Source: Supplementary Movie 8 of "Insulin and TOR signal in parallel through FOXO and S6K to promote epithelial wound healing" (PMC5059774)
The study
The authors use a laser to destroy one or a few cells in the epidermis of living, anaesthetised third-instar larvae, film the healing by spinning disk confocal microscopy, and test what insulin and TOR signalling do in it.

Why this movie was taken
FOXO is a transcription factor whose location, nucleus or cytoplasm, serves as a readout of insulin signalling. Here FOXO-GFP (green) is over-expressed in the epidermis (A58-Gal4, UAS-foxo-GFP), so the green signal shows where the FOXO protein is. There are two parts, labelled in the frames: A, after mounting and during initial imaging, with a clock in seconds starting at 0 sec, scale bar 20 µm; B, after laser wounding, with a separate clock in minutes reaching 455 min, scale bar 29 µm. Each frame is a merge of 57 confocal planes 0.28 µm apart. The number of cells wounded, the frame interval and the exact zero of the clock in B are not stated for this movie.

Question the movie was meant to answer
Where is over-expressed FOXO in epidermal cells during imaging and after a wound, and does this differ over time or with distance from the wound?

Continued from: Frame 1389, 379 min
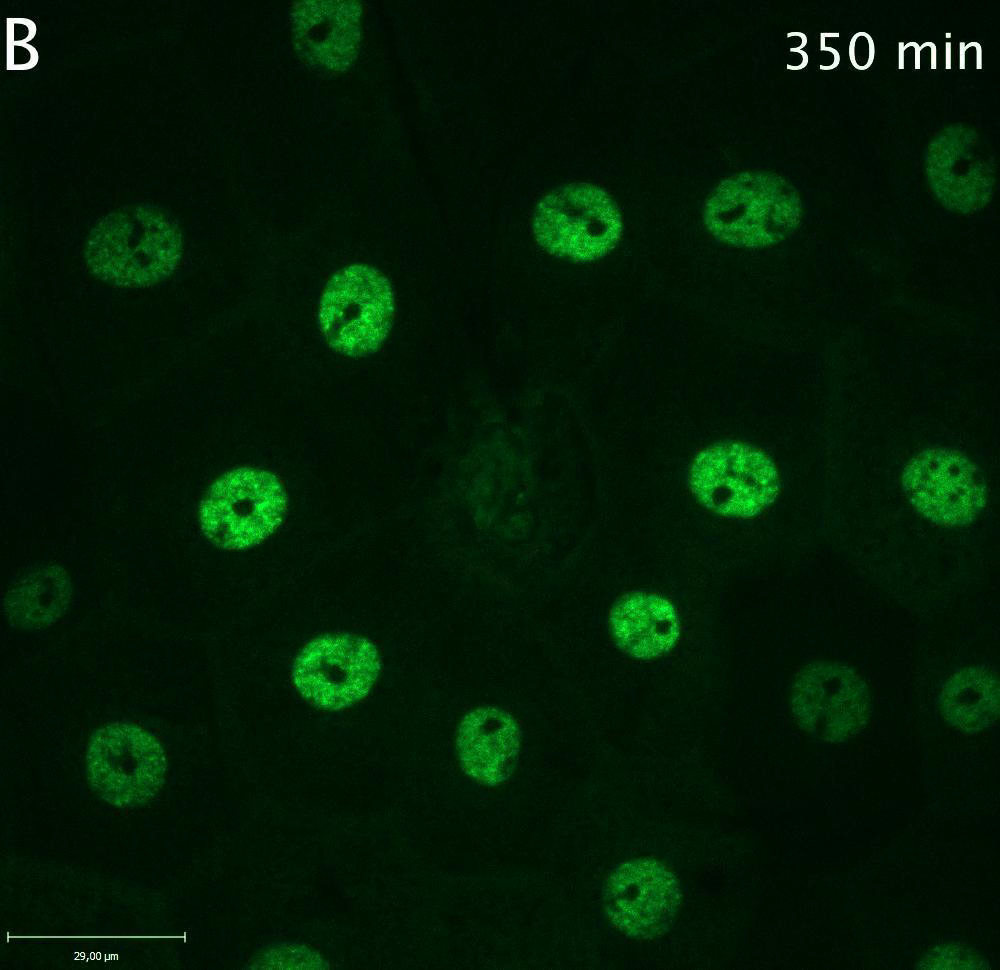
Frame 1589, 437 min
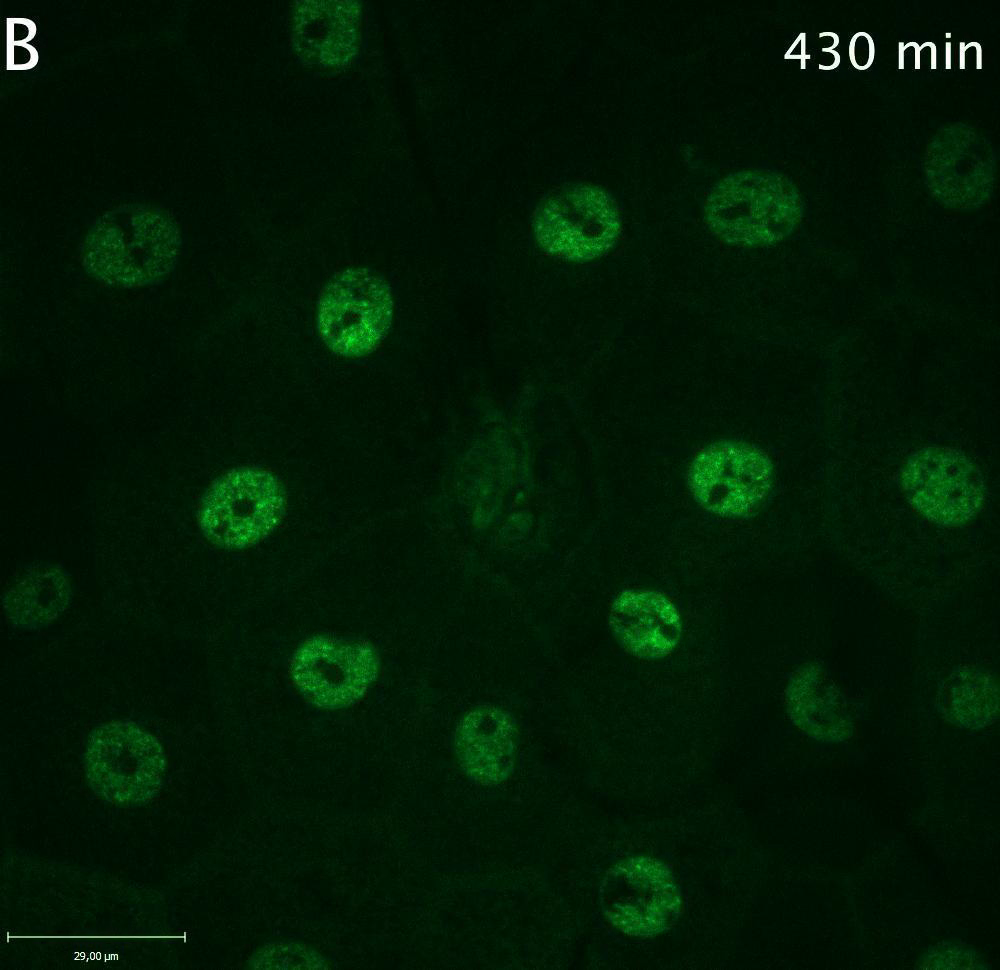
The epidermis stays sealed and FOXO stays mainly nuclear to 430 min, but on one side of the former wound narrow FOXO-poor bands spread through the sheet and nuclei there develop local notches. The bands, a few micrometres wide, start small beside a FOXO-poor cell, lengthen and branch by 410 min and cut across cells rather than following their borders; by 425 min one curves around a smooth, rounded patch of cytoplasm. A second-row nucleus has a bite at one edge by 360 min; its dark area later lies elsewhere in the nucleus. One wound neighbour is notched by 390 min and partly rounds out by 430, when a distant nucleus crossed by a band becomes crescent-like.

Such patchy, shifting changes are not export, which would lower FOXO throughout a nucleus. Something probably displaces cytoplasm and dents nuclei along these paths: folds or detachment of the sheet, or unlabelled cells such as haemocytes, or tracheal branches, lying against it; shadowing by something overlying is also possible. Declining tissue health after hours of mounting could contribute.

Elsewhere nuclei keep dimming slowly without a cytoplasmic gain, so bleaching or turnover still fits, with no visible recovery of PI3K/Akt signalling. At the closure site, the ridges sharpen slightly, while nearby nuclei hardly move.

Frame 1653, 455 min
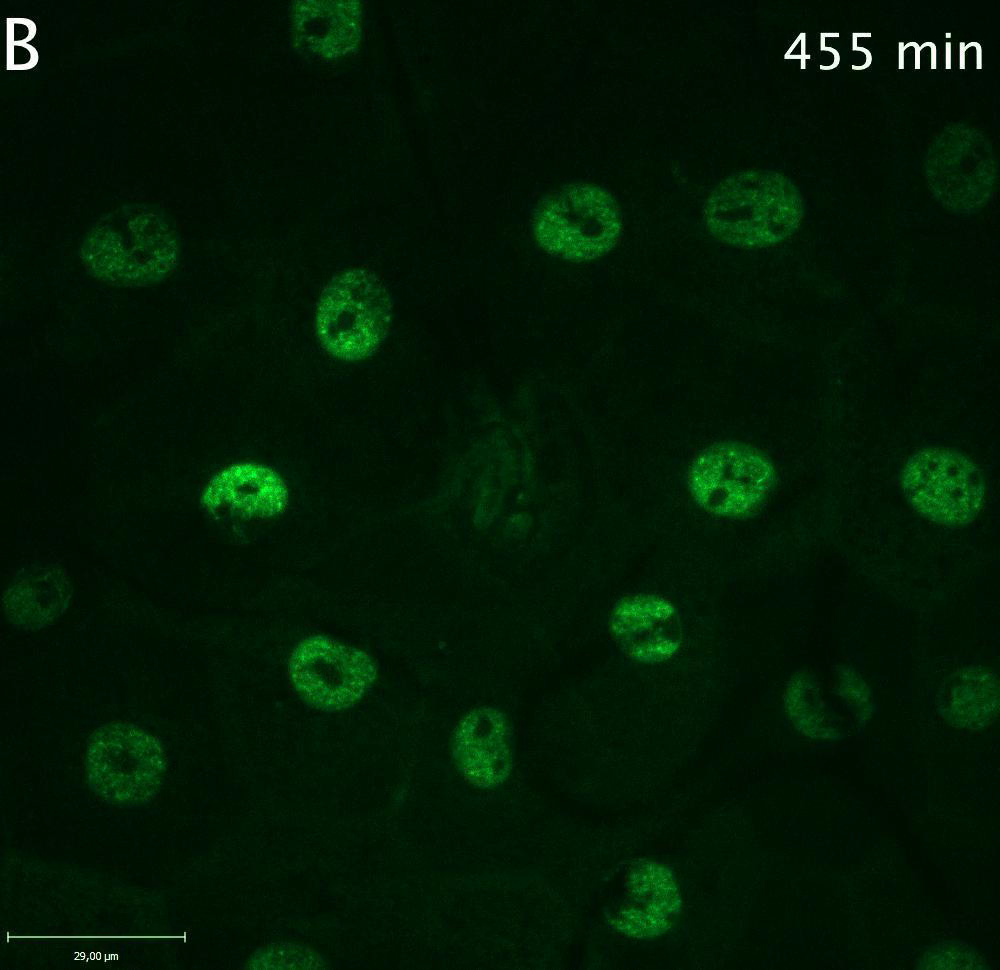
The epidermis stays sealed and FOXO stays mainly nuclear to 455 min, but one cell beside the former wound abruptly rearranges its nuclear contents. From about 445 min its nucleus loses FOXO along one side, and by 455 min the FOXO-rich part is about 9 µm deep instead of 13 µm and a third brighter. Its total nuclear FOXO stays about the same and its cytoplasm does not brighten, so the FOXO-holding contents are probably being squeezed together, not exported, and simple shadowing is unlikely here.

The FOXO-poor bands meanwhile lengthen and darken, and by 440 min another crosses the sheet between this cell and the neighbour next to it. The same agent may therefore be reaching this nucleus: a fold, a neighbouring structure or an unlabelled cell pressing on it. A vacuole, or chromatin condensation in a failing cell, is also possible.

The distant crescent-like nucleus regains FOXO at its far side, leaving a dark cleft between two lobes where a band crosses it, which fits a shifting indentation or obstruction.

The closure site holds. FOXO export was therefore a transient response around the wound, with no visible sheet-wide recovery of insulin signalling before the film ends.

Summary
Larval epidermal cells hold FOXO in the cytoplasm when insulin signalling through PI3K/Akt is active, and let it enter the nucleus when that pathway falls or stress signals prevail. In part A, FOXO is mainly cytoplasmic at 0 sec, reaches equality in different nuclei between about 180 and 230 sec, and is nuclear across the unwounded field by 252 sec. It is already nuclear before wounding in part B.

After the laser destroys what looks like one cell at about 0 min, surrounding cells export FOXO. Some respond by 5 min, and all seven neighbours by 20 min. Some second-row cells also export FOXO, but refill sooner. More distant nuclei instead gain FOXO until about 55 min. Neighbouring nuclei regain FOXO unevenly from about 20 min, several pausing at 40 to 60 min, and the weakest fills mainly after 120 min. Meanwhile the neighbours spread thin extensions over the gap, which is no longer discernible by 150 min, and the old margin draws in more slowly. FOXO-GFP then dims slowly in all nuclei, probably through bleaching or turnover, but stays nuclear to 455 min, although FOXO-poor bands cross the sheet and a few nuclei become notched late on.

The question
The movie answers this partly. Location over time is clear: FOXO moves into nuclei during imaging (0 to 364 sec), is nuclear at -5 min, leaves nuclei around the wound between 5 and 20 min, and has returned by 190 min. Distance matters, because export is confined to the first row and some second-row cells, while distant nuclei move the other way. Timing does not follow distance strictly, since some second-row cells responded before some neighbours.

The cause is not shown here. In companion recordings of the same study, endogenous FOXO also leaves and re-enters nuclei around a single-cell wound, and PIP3 rises at the wound edge, which supports a local PI3K/Akt pulse; a review of this work attributes the export to insulin receptor activation (PMC6352908). Mounting and imaging pre-load the nuclei, there is no unwounded control over hours, and one wound with over-expressed FOXO limits generality.

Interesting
First, export is brief and asynchronous and runs against a continuing drift of FOXO into distant nuclei. A local PI3K/Akt pulse that briefly overrides a tissue-wide fall could explain this; calcium may start it. The opposite directions are well supported, but the cause is not. Imaging calcium, PIP3 and FOXO in the same larva, with and without PI3K inhibition, would test it.

Second, the gap closes mostly while FOXO is returning to nuclei, chiefly by spreading inside a margin that contracts less. In a companion single-cell wound, a myosin cable forms and contracts as the gap closes, and FOXO is reported to suppress cable assembly (PMC6352908), so over-expressed FOXO may have shifted closure toward lamellae. The timing is clear, but the mechanism is a guess. Myosin and membrane markers at matched single-cell wounds, with and without FOXO over-expression, would test it.

Third, FOXO-poor bands branch across the sheet from about 350 min, outlining a rounded area about 30 µm across, and several notched nuclei lie on or near them. One nucleus shrinks its FOXO-rich area by a quarter without losing total FOXO, so something may be pressing on the sheet. Folds, unlabelled cells, shadowing or failing cells remain possible. Labels for chromatin, nuclear envelope, trachea and haemocytes, with unwounded controls, would help.

